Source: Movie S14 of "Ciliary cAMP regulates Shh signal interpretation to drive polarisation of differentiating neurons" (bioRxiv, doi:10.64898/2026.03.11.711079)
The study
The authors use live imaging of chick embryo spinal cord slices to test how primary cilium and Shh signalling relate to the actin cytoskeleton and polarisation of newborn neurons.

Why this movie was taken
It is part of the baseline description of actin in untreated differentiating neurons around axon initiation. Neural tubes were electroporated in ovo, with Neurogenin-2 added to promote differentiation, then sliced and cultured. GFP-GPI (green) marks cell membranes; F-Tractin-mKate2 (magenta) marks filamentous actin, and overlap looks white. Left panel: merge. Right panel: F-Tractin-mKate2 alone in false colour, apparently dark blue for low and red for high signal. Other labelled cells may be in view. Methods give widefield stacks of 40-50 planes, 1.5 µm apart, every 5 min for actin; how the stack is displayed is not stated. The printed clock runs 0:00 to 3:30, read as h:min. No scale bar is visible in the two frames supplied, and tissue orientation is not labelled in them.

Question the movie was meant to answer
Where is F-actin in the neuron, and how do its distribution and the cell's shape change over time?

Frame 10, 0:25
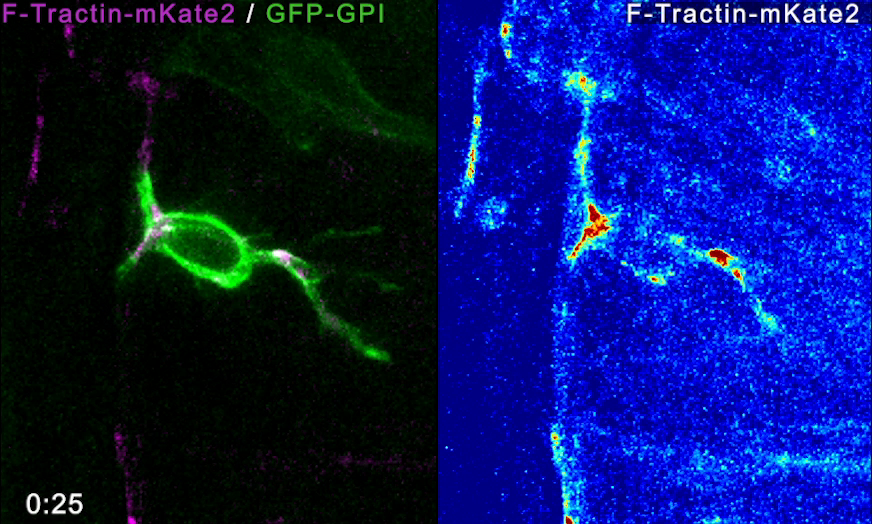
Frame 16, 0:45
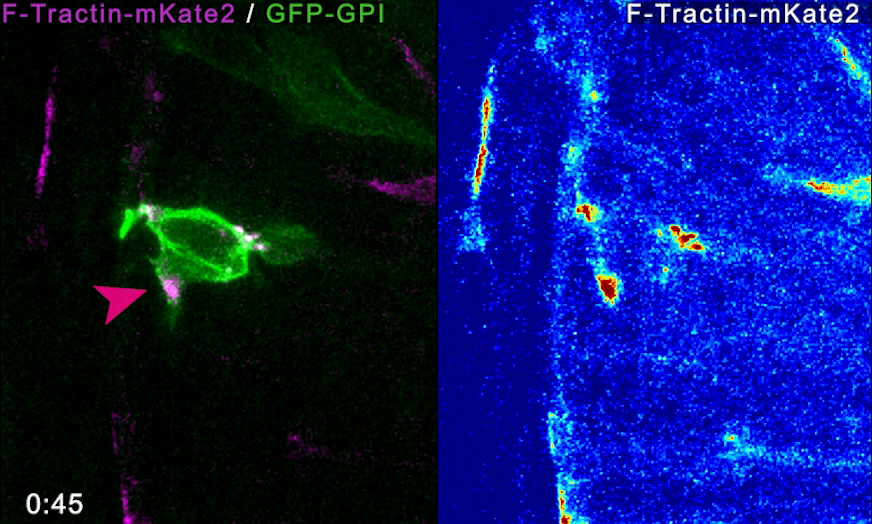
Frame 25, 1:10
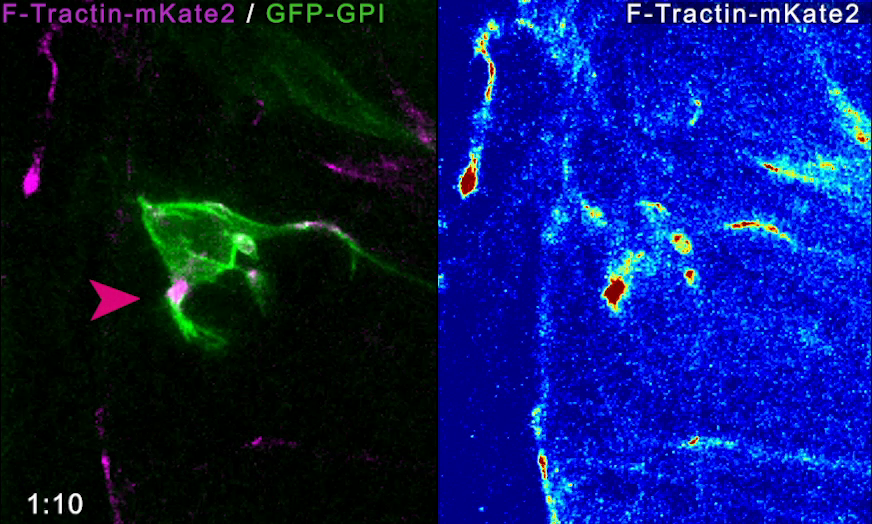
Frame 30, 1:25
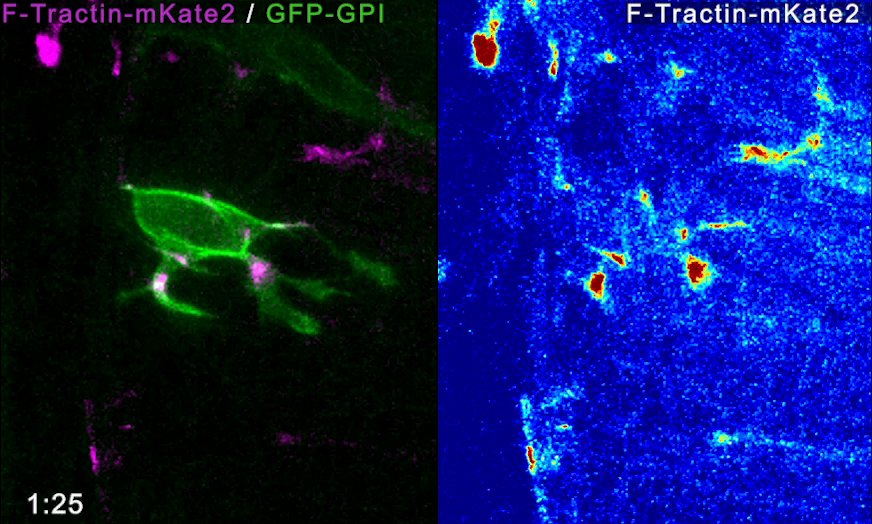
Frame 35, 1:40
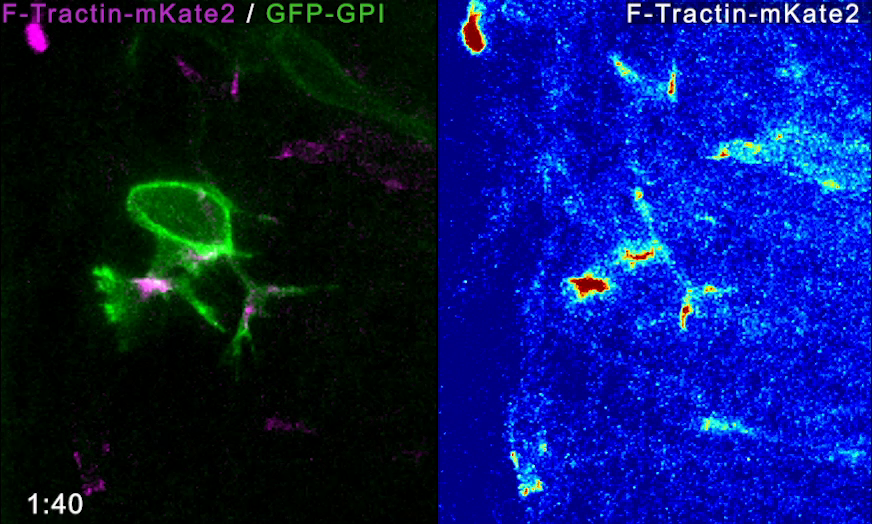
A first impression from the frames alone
A cortical F-actin patch appears to sweep along the soma underside, in opposite directions on two occasions, and each arrival precedes an outgrowth. Seen: at 0:30 a small focus sits on the inner part of the lower flank. At 0:35 it is a band along the flank, at 0:40 a dense focus toward the basal side, and at 0:45 it lies inside the new process. The shift is roughly 0.6 soma lengths in 10 min. From 1:30 to 1:50 an underside focus shifts the other way, from the stalk side to the inner lower corner, and F-actin then fills the inner lower process (1:50-1:55). Inference: the neuron may choose sites by moving one excitable cortical actin domain round the soma rather than nucleating each site independently. That gives a possible link between actin position and outgrowth site, and a reversal of direction argues against tissue drift. Known: travelling actin waves occur at cell cortices and along neurites. With five-minute sampling, sequential assembly at separate sites could look the same.

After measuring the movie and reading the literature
Actin spots shift beneath a newborn neuron
In one newborn neuron, bright actin spots under the cell body appear to change position twice, in opposite directions, but several spots usually coexist, neither shift can be shown to come before an outgrowth, and images five minutes apart cannot tell a moving patch from spots that form and vanish in turn.

The tests that the claim most needed came out against it or cannot be run. Outgrowth could be shown to follow the actin shift in 0 of 2 events; travel cannot be separated from sequential assembly at five-minute sampling; no second cell was testable. All this concerns one neuron.

What is seen. The 71 frames hold 43 distinct images. With the soma edge unwrapped, the underside focus goes from 58° (medial) at 0:30, through a long band at 0:35, to 156° (basal) at 0:40, about half a soma length. It had shifted the opposite way from 0:20. From 1:30 to 1:45 the peak steps medially through 143°, 88°, 60° and 42°. So the shifts are real in 2 of 2 events, but in the second the soma corner retreats 29 px while the focus advances 29 px.

Order. In event 1 the lamella appears in the same image as the band, at overlapping angles; an actin lead under five minutes is possible. In event 2 the medial lower process, with actin of its own, is there well before the arrival. Of 14 cortical arrivals, 7 came where protrusion already existed, 3 coincided, 2 led and 2 gave none; leads were 1-2 at every threshold. Protrusion gain goes with F-actin in the same image (r 0.17, p about 0.001), not earlier ones.

Travel. The pooled kymograph shows no displaced correlation beyond shuffling, although the test recovered synthetic patches, even with only two sweeps. At least two hot arcs coexist in 22 of 26 images, which contradicts a single domain. Against my reading: event 2 is ordered, the 0:35 band could be a spreading patch, and 2 arrivals did lead. One real sweep remains possible.

My inference (about 65%) is turnover of several foci at protrusion bases in a deforming cell. Mechanism is untested. Five other movies gave no clear case but are poor tests.

The authors report accumulations around the circumference, with one maturing baso-ventrally in 22/25 cells. Figs 4A and S4A show this very cell. The S4A rose plot, 25 cells, has maturing accumulations mostly near the axon site but some 90-150° away; relocation could explain those, but timing is not stated. Fig. S5 concerns the axon shaft. The nearest opened paper, Moore 2022 (PMC9638849), describes the same behaviour in zebrafish spinal neurons; Lin 2026 (PMC13538037) describes a somatic actin oscillator in mouse. Only perimeter travel would be new, and it is not shown.

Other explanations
1. A genuinely travelling or spreading cortical patch in one or both events (about 25%). For: ordered positions in 2 of 2 events, the 0:35 band, off-site wedges in the Fig. S4A rose plot. Against: no travelling signal in the pooled kymograph, 30-60° jumped per sample in most steps, coexisting foci. Deciding test, fast 3D imaging, cannot be run here.
2. Mainly soma rotation or shortening and a projected membrane fold (about 10% as main cause; contributes to event 2). For: corner retreats 29 px as focus advances 29 px; 1:30 focus inside the silhouette. Against: in event 1 the centroid and lower corner moved about 10 px or less from 0:30 to 0:40, the focus about 50 px.
3. Tissue drift: unlikely. Estimated at 0-6 px per step, but registration error near 0.5 makes this weak.
4. Duplicate frames: rejected as cause; they only reduce the sample number.
5. One excitable domain choosing outgrowth sites: not supported. More than one hot arc in 22 of 26 images; outgrowth shown to follow in 0 of 2 events. An actin lead under 5 min is not excluded, notably at 0:35.

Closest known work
Nearest: PMC9638849 (Moore 2022; opened in passages). Zebrafish spinal neurons in vivo: transient protrusions first in many directions, then restricted baso-ventrally; F-actin enriched there before the nascent axon (14/15 cells; more than 30 min before in 10/15). Same cell type and event. What would be left as new is only lateral movement of a patch along the soma, which is not established here.
PMC13538037 (Lin 2026; opened in passages): mouse cortical and hippocampal neurons; periodic ARP2/3-dependent somatic actin patches send waves into one neurite, also in slices. Same idea of a somatic actin oscillator; waves described run from soma to neurite, not along the soma perimeter in the passages read.
PMC3121664 (Andersen 2011; opened in passages): Rohon-Beard neurons; scattered F-actin patches on the cell body and accumulation at the axon initiation site.
PMC4805541, PMC5372798 (not opened; search openings only): soma-to-tip actin waves in cultured neurons. PMC9206115 (not opened): travelling cortical waves in frog and starfish.

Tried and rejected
Tests needed and results. (a) Travel rather than hopping: pooled kymograph negative with positive synthetic controls; fast 3D imaging or photoactivation cannot be run. (b) Arrival predicts outgrowth: lead-lag negative except at lag 0; arrival count 2 of 14 lead, threshold-dependent. (c) Reversal independent of cell movement: holds for event 1, only partly for event 2. (d) Repeat in other cells: not testable in the 5 movies opened; no kymographs were made there.
Failed steps: the first mask took in processes (replaced); the first statistics output was truncated (rerun). Frame 20 was labelled 60 min in my scripts; as the 43 images fit a 5-min series it is probably 0:55. Searches for a patch travelling round a neuronal soma or a rotating cell-edge wave found no direct match.

